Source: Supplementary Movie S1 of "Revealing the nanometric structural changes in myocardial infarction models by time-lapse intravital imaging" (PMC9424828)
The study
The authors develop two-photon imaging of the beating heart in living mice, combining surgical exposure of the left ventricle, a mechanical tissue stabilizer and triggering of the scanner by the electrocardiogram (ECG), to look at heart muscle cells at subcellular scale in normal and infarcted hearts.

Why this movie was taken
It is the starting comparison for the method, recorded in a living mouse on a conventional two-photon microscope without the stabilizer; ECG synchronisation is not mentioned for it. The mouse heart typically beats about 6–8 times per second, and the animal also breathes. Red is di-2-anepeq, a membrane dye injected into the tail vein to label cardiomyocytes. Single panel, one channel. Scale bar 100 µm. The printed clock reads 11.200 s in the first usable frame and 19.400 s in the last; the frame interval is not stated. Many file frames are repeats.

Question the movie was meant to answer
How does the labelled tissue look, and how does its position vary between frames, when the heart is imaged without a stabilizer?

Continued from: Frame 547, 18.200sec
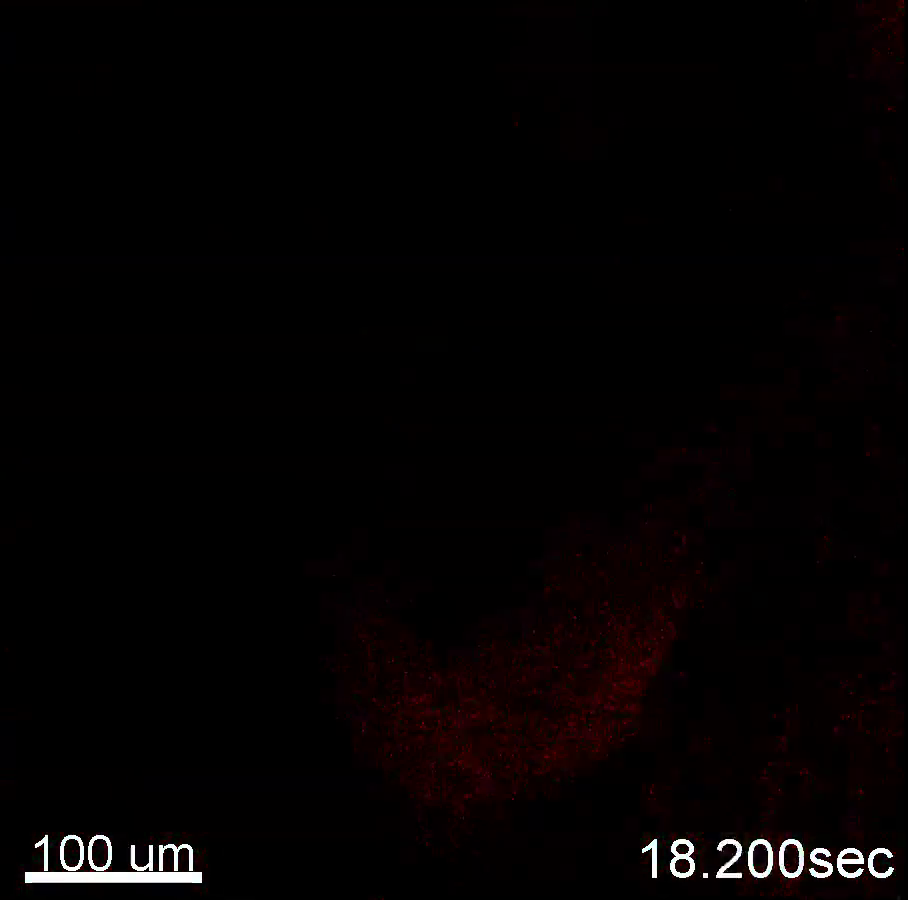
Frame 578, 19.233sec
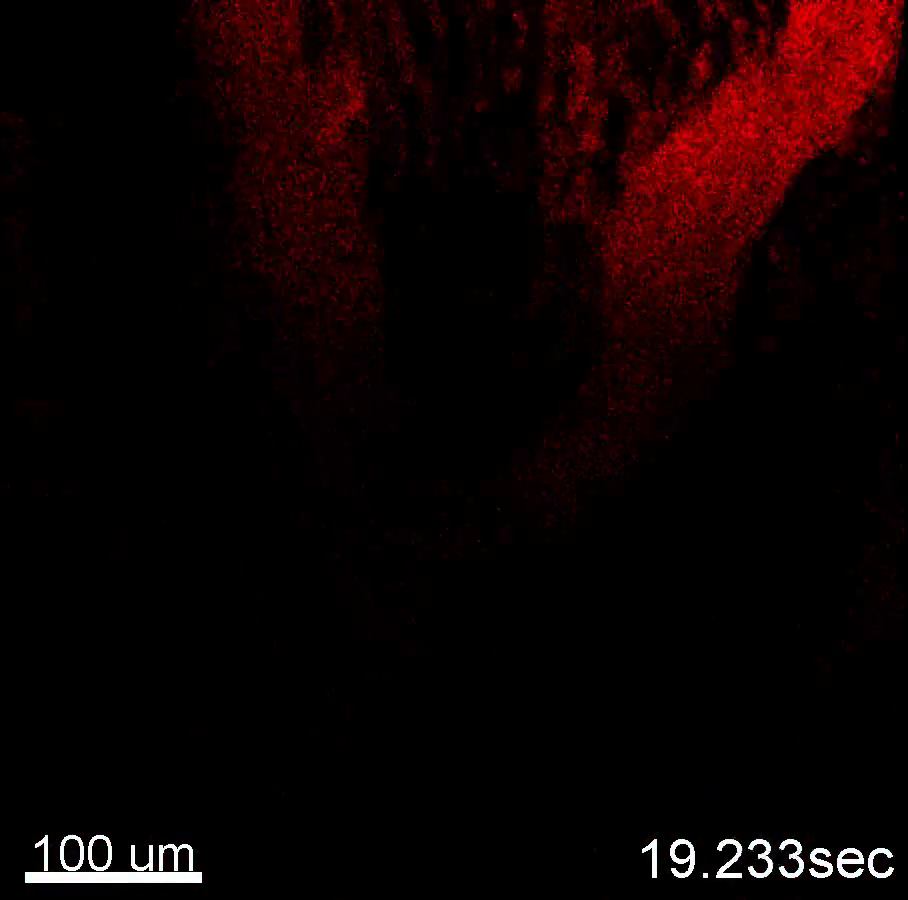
The unrestrained wall now spends long spells beyond the depth where tissue can be seen. It is almost completely out of focus from 18.23 to 18.40 s, and the fork's limbs fade in slowly to a weak peak near 18.57 s. They are nearly lost at 18.77 s and show faintly at 18.83 s, after which the field is dark from about 18.93 to 19.20 s. Between excursions the fork has become much dimmer than at 16.4 s, so the resting wall has probably drifted until focus lies deeper. The slow rises and falls again suit a strongly slowed heart.

At 19.233 s the limbs are suddenly bright, which shows that the dye was still there through the dark spells. The limbs fade toward the fork's junction, while at 18.200 s the deeper junction of trunk and thinner vessel was in focus; a tilted wall cut at different depths explains both.

From 18.533 to 19.233 s, both limbs shift about 70–90 µm the same way with little change in spacing. The thinner vessel is carried to the field's edge, which favours bulk displacement over local stretching. Muscle lines about 15–20 µm apart return between the limbs, but T-tubules remain unresolved.

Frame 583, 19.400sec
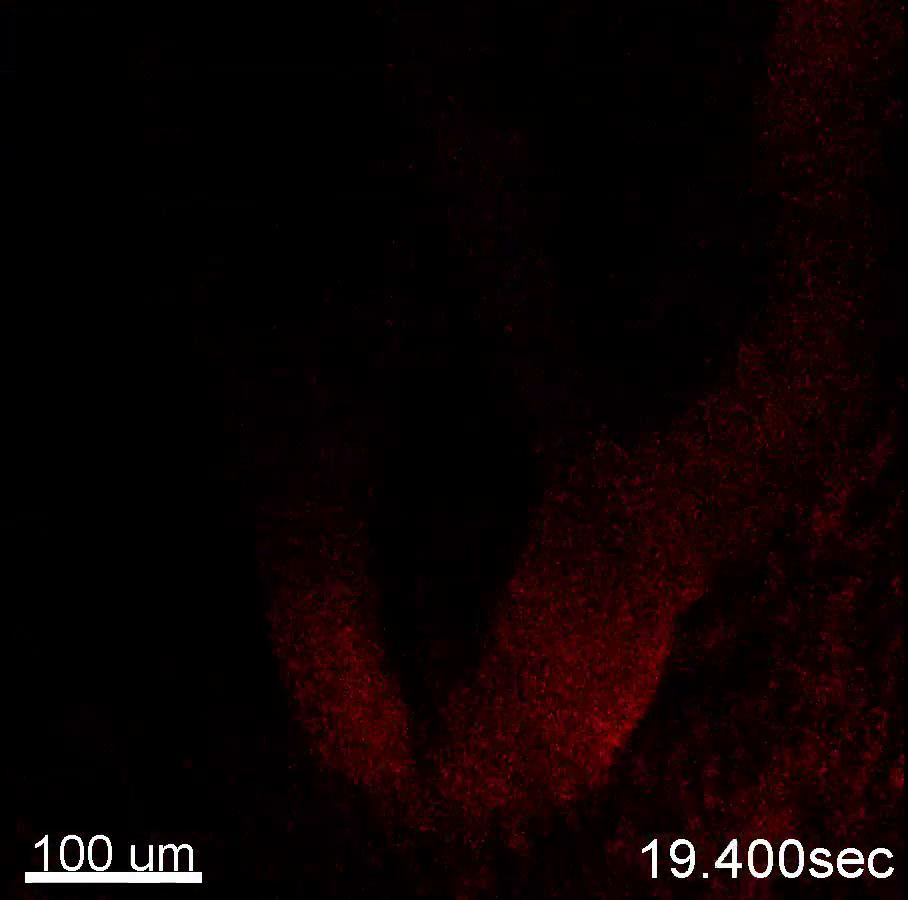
The loose wall ends this stretch with another large excursion, about 1.2 s after the last: quick entry, brief rest, quick loss. The fork is carried about 80 µm by 19.266 s and another 60–70 µm by 19.300 s, at 2–2.5 mm/s. It then shifts only about 10–25 µm through 19.366 s while vessels and muscle fill the field, before near-darkness returns within 33 ms. No epicardial rim appears, so this swing probably stops short of the surface. The rest of about 67 ms could be the turning point of a breath, end-systole or slow filling; ECG triggering could select only the cardiac moments.

During the rest, labelled lines about 15–20 µm apart run alongside the thinner vessel, fitting the borders and capillaries of weakly labelled myocyte rows; T-tubules stay unresolved.

At 19.400 s the muscle rows vanish, but the dim trunk extends below the fork and meets the thinner vessel in the second V. The fork above it is still faintly visible, so mainly depth changed. This places the trunk deeper than the rows, as the same V did at 18.200 s, and again the thick vessels outlast the muscle.

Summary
The left ventricular wall carries aligned cardiomyocytes, capillaries and larger coronary vessels as one moving tissue. Di-2-ANEPEQ outlines a forked vessel, up to about 80 µm wide, with a thinner vessel joining its trunk (clearest at 16.400 s). It appears to lie below the outer muscle, so it could be a vein or an artery. Lines about 15–20 µm apart are probably myocyte borders and the capillaries along them.

The unrestrained wall moves on two clocks. Tissue is lost and regained about every 0.13–0.17 s through the first 13 s, near 7 per second, as expected of the heartbeat. Larger excursions, probably breaths, recur about every 0.7–1.1 s. They carry focus from deep tissue through vessels and muscle to a rim that is probably the epicardial surface (11.83, 12.77, 13.43, 14.53, 15.17, 16.03, 16.93 and 18.10 s), and at 13.50 s almost outside the heart. From about 13.5 s the quick cycle lengthens, to about 0.3 s by 15 s and 0.4 s by 17–18 s, so the heart probably slows. Excursions spread to 1.2 s, and the fork between them grows dim. Recovery, even at 19.30 s, rules out dye loss as the main cause.

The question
The movie answers the positional part clearly: without a stabilizer, successive frames sample different places and depths. Tissue disappears within 33 ms (12.833–12.866 and 19.366–19.400 s), sideways steps reach about 2 mm/s (12.87–12.90 s), and the fork shifts some 200 µm between 14.47 and 14.63 s. The order of layers shows that the dark views are mostly focus too deep, but the depth change cannot be measured in micrometres.

It answers the labelling part only partly. Large vessels and muscle texture are recognisable at 13.933 and 16.400 s, but individual cardiomyocyte outlines and T-tubules are not resolved. In the study's stabilized movie the same dye shows striated cells some 15–20 µm wide with strongly labelled borders, so motion and the coarser, wider view probably limit this one. The two rhythms can be told apart by their timing, but assigning them to beat and breath needs an ECG and a breathing trace.

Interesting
Vessel interiors are brighter than the apparent myocyte rows (13.933, 16.400 s). Much of the dye may still be in blood, in plasma or on blood-cell membranes, rather than in sarcolemma. I am moderately sure. A co-injected plasma dextran and imaging at set times after injection would test this.

The quick cycle slows more than twofold within about 5 s, and the fork pauses for about 0.4 s around 16.5 s. Bradycardia from anaesthesia, cooling or impaired breathing is a guess. The excursions stretch less than the quick cycle, which argues against a simple clock error. I am moderately sure that the motion slows, less sure why. ECG, temperature and airway recordings, with a short breath-hold, would test it.

The mesh and small rounded bodies near the rim (15.166, 16.933 s) could be subepicardial cells, connective tissue or vessels cut across. Confidence is low, since motion during scanning distorts shape. A stabilized depth stack with collagen second-harmonic imaging and endothelial or macrophage reporters could identify them.

